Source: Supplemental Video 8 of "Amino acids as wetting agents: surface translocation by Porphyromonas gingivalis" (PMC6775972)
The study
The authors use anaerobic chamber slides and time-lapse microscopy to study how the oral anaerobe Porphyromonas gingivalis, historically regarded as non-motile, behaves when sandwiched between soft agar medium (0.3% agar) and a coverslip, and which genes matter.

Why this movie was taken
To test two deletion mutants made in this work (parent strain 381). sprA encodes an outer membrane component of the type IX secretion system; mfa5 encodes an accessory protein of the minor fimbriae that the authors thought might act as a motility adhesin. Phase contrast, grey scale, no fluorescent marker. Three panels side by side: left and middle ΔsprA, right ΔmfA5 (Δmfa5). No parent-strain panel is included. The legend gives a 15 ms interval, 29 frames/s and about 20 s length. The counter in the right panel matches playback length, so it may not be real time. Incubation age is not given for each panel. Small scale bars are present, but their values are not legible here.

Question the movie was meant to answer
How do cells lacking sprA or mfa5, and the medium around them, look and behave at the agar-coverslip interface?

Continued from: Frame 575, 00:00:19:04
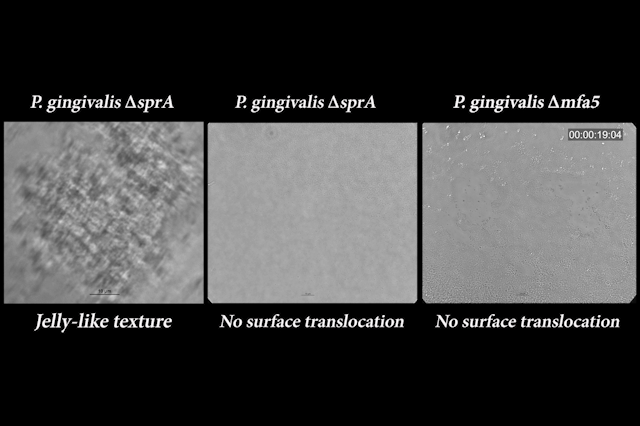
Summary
*P. gingivalis* has no flagella, so crossing an agar-glass interface would depend on its envelope. SprA forms the outer membrane channel of type IX secretion, which exports gingipains and, in gliding relatives, motility adhesins. Other work shows that Mfa5 uses this route to reach the minor fimbriae [PMC8313007, PMC7835359].

The left ΔsprA material stayed one cohesive mass throughout. After a slight outward excursion at about 00:00:01:06, it swung inward at about 00:00:02:21 and back at about 00:00:03:27, then rocked repeatedly until 00:00:12:18, its outer upper part moving most. The largest single swing, at 00:00:12:00, moved that part by nearly a quarter of the scale bar's length. Rocking was weaker by 00:00:14:22. From 00:00:15:16 the left recording replays from its start, so later movement is a repeat. Patches kept their neighbours and the border gained no lasting ground, so outside forcing of a soft network is likelier than cell-driven movement. The middle ΔsprA field stayed nearly featureless. The Δmfa5 granular layer, probably packed cells, and the outlying specks held their places, but neither of these panels shows any image refresh, so both are effectively still pictures.

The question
The movie answers this partly. The left ΔsprA material looks and deforms like a weak jelly, best shown by its opposite shifts at 00:00:08:12, 00:00:09:00, 00:00:11:04 and 00:00:11:12. Its individual cells are unresolved, so cells and altered medium cannot be separated. Its roughly 52 separate images span about 0.8 seconds at 15 ms each, or 15.5 seconds if playback is real time. The middle ΔsprA field shows no spreading colony, but offers no cells to follow. The Δmfa5 layer and specks match at 00:00:00:00 and 00:00:19:04, which records how the field looked and does not test movement, fast or slow. In the study's separate recording of motile *P. gingivalis* (Supplemental Video 3), closely packed cells jostle and change positions during comparable playback, at higher magnification. Without a matched parent panel, lack of translocation cannot be assigned to either deletion from this movie.

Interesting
1. The ΔsprA mass strains unevenly, by about one percent in the larger swings, yet returns close to its earlier arrangement. It may be a weak elastic network, perhaps of protein left undigested without exported gingipains. I am moderately sure of the cohesion, but the cause is a guess. Particle-tracking microrheology of parent, ΔsprA, complemented and gingipain-null cultures, with added protease or DNase, would test both.

2. The two ΔsprA fields differ sharply: one is a textured mass, the other almost blank. Jelly may form only in patches, or at certain ages or depths. The difference is clear, but magnification, focus or cell density could explain it. Matched tile scans and z-stacks over time, with a membrane stain, would tell.

3. The Δmfa5 cells may be held in place, perhaps by FimA fimbriae or simply by the agar, but a picture without refresh cannot show it. Confidence is low. Adhesion tests under flow with Δmfa5, ΔfimA and the double mutant, plus hours-long tracking beside the parent, would separate attachment from movement.

